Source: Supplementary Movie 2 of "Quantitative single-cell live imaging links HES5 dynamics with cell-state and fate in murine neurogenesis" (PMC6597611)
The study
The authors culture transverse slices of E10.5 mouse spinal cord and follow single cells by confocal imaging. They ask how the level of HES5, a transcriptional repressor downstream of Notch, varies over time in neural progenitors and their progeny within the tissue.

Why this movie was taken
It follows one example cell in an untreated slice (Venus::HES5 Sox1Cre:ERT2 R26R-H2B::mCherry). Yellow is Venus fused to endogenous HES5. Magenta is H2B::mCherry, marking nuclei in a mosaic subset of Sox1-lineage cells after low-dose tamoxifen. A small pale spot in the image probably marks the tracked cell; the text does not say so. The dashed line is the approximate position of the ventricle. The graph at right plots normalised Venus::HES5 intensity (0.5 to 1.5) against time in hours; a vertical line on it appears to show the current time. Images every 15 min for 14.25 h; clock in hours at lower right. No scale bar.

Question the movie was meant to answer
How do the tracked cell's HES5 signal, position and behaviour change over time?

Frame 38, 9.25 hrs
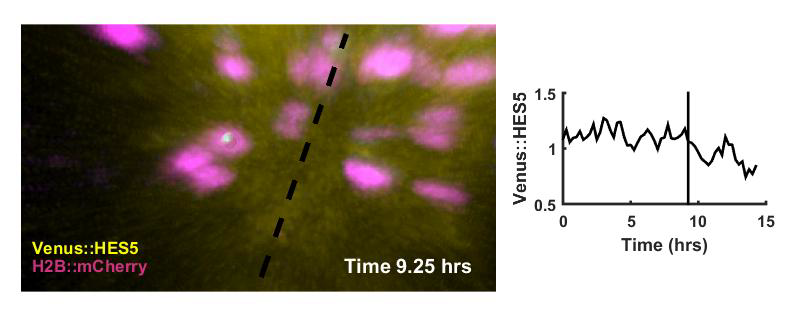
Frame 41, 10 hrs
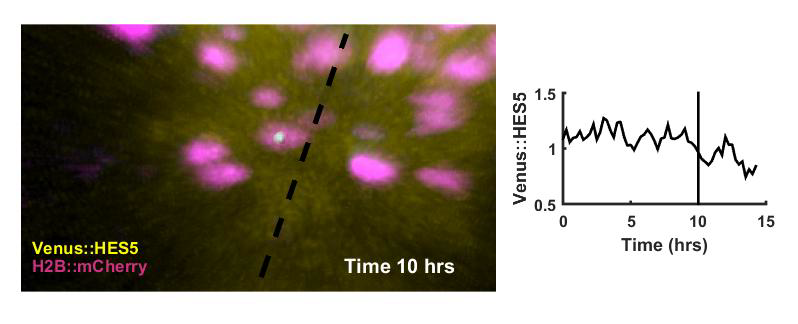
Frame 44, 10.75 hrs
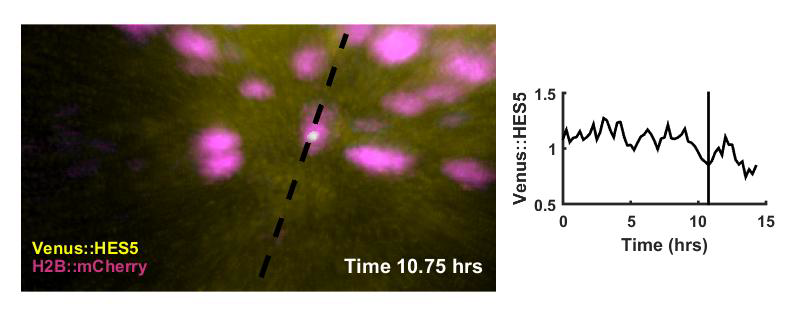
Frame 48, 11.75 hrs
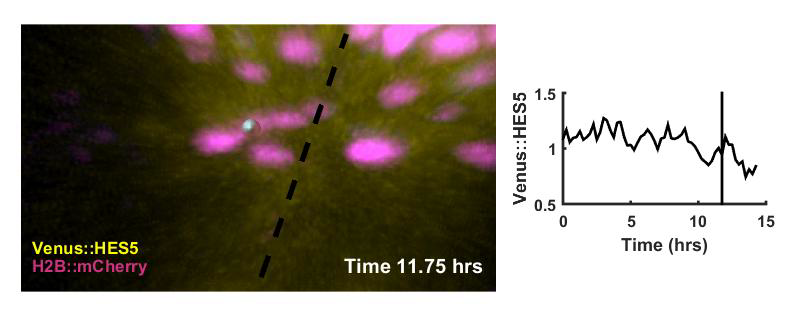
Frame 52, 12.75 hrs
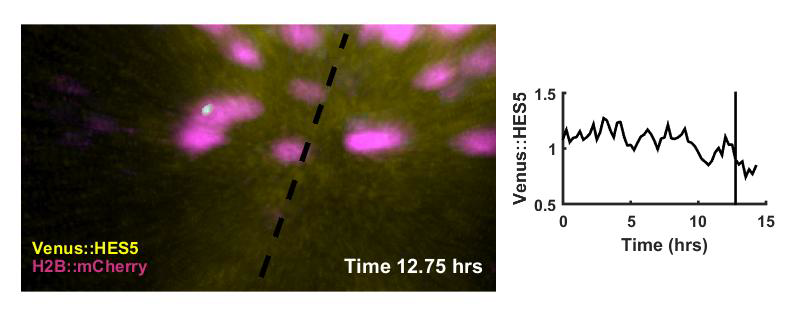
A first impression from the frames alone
HES5 falls through the premitotic apical run, bottoms around probable mitosis, rebounds, then falls further. Frames and trace: HES5 eases from about 1.05 at 9.25 h to 0.85 near 10.75 h, when the nucleus is at the ventricle. It recovers to about 1.1 at 12 h, drops to about 0.75 at 13.5 h and ends near 0.85. This is the largest excursion on the trace and it brackets the only probable division of this lineage. Established: HES5 turns over quickly and represses its own gene, and HES5 oscillations become commoner and larger as cells enter differentiation (PMC8144840). Inference: the G2 run or mitosis may reset the feedback loop, so the daughter starts a new swing at a fixed phase. The fall starts before arrival at the ventricle, so mitotic transcriptional shut-off alone cannot explain it. It is one division, and rounding, depth change and neighbour signal remain possible.

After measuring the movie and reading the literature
HES5 dips as nuclei reach the ventricle
In 2 of 2 plotted spinal-cord cells that make a clear run to the ventricle, the published HES5 trace starts falling before arrival, has a local low there and recovers within about an hour, but two cells cannot show whether this is biology, optics or chance.

What could not be tested comes first: a reset of the HES5 loop by division needs many traces aligned to anaphase, with both sisters followed. Two cells are available, neither with a measurable sister.

Neural progenitor nuclei travel to the ventricle in G2, divide there and move away (established). The tracked cell's trace does what the first reader wrote: 1.17 at 9.0 h, 0.855 at 10.75 h, 1.09 at 12.0 h, 0.76 at 13.5 h. The marker reaches the line at 10.5-10.75 h, and mCherry compacts then shows two lobes. The fall begins before the steep run. Yellow around the marker follows the trace. mCherry has no special trough at that time, though it does drop between 9 and 10 h as a neighbour separates.

In Movie 1 the only marked cell with a clear apical run, the black one, arrives at 3.25-3.5 h. Its trace falls from 105 at 2.25 h to 81 at 3.5 h and regains 109 by 4.25 h. So 2 of 2 plotted cells show a local low at arrival, ranking 0.023 and 0.029 within their own traces.

Much counts against a strong reading. The trough's size is ordinary: 19% of noise-model traces have one. Neither trace is at its lowest at the ventricle. Near-line frames at the start of the main movie show no dip, so closeness alone is not enough. Dividing by the visible tissue mean flattens the main dip. In Movie 1, yellow just outside the marker disc rises at arrival and mCherry falls, probably because the disc covers the nucleus; that trace has no pixel support. Ranks move to 0.045-0.114 with small shifts of centre. The cells may share a slice, and Movie 1's division is hidden.

A real nuclear dip is the best single account, at about 40%; chance, and optics or envelope breakdown, are about 30% each. The timing is seen; the cause is inferred.

The source plots this trace in Fig. 5h and couples its change of dynamics to division in the movie description. Its trace figures and heatmaps (Figs 2, 4, 5, 7; Supp. Fig. 4) are not aligned to mitosis. HES1 in breast cancer cells is instead high before mitosis, and chick Notch reporting most often starts before it. What is left as new is the timing of a HES5 trough in two cells. The authors' 20 mapped divisions, aligned with mCherry and depth as controls, could settle it.

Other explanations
1. Ordinary HES5 fluctuation (mean period 3.3 h) coinciding with arrival: about 30%. For: 19% of AR(1) traces have such a trough; other swings in both traces are comparable; n=2. Against: matching timing in the second cell.

2. Optics or segmentation (rounding, envelope breakdown, z change, averaging with surrounding Venus): about 30%. For: individual cells can correlate strongly with z although the pooled r is -0.24; crop normalisation flattens the dip. Against: Venus is flat from -60 to +40 px around the line (0.97-1.02); main-cell mCherry has no special trough at 10.75 h; the decline starts before compaction. Not against: mCherry does fall between 9 and 10 h.

3. Neighbour or sister overlap shaping the rebound only: about 25%, overlapping the above. At 11.75 h the marker sits where mCherry is low and later merges with a bright neighbour.

4. Tissue bleaching: under 5%. Tissue Venus falls smoothly.

5. The fall after 12 h as differentiation-linked loss while moving basally: about 65%, the authors' account.

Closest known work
Nearest: PMC6597611 (source, opened): same trace, a noisy-to-oscillatory change coupled to division. Left as new: a local trough timed to apical arrival, in 2 of 2 plotted cells.

PMC12974427 (opened): endogenous HES1 in MCF7 is linked to the cell cycle, but high before mitosis and dipping near G1/S, 10-14 h before the next division; a movie note says signal spreads into the cytoplasm at envelope breakdown. Same idea; different factor, cell and phase. The envelope effect could itself give a mitotic dip.

PMC3201213 (opened): chick Hes5-1 promoter reporter; Notch most often switched on before mitosis, usually kept in both daughters. Opposite direction, but onset of a reporter, not endogenous protein level.

PMC13286377 (opened): HES1/HES5 state changes seem to follow divisions; 5 of 24 divisions gave divergent daughters. No mitotic trough in passages read.

PMC8144840 (opened): HES5 microclusters; synchrony of sisters after division not ruled out; no alignment to mitosis in passages read.

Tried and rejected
Bleaching: smooth tissue decline. Dark ventricle: flat profile near the line. Trough size as evidence: rejected, 19% of AR(1) traces. Duplicate frames: none. mCherry control: run in three masks; usable in the main cell, not in Movie 1. Movie 1 pixel Venus as confirmation: failed, it rises at arrival. Position alone as predictor: rejected. Early black-cell tracks jumped and were discarded; the a check path was checked in crops. A clipped digitisation was redone. Earlier wording that HES5 is 'lowest' at the ventricle is withdrawn: it is a local low. Sister HES5 could not be measured.

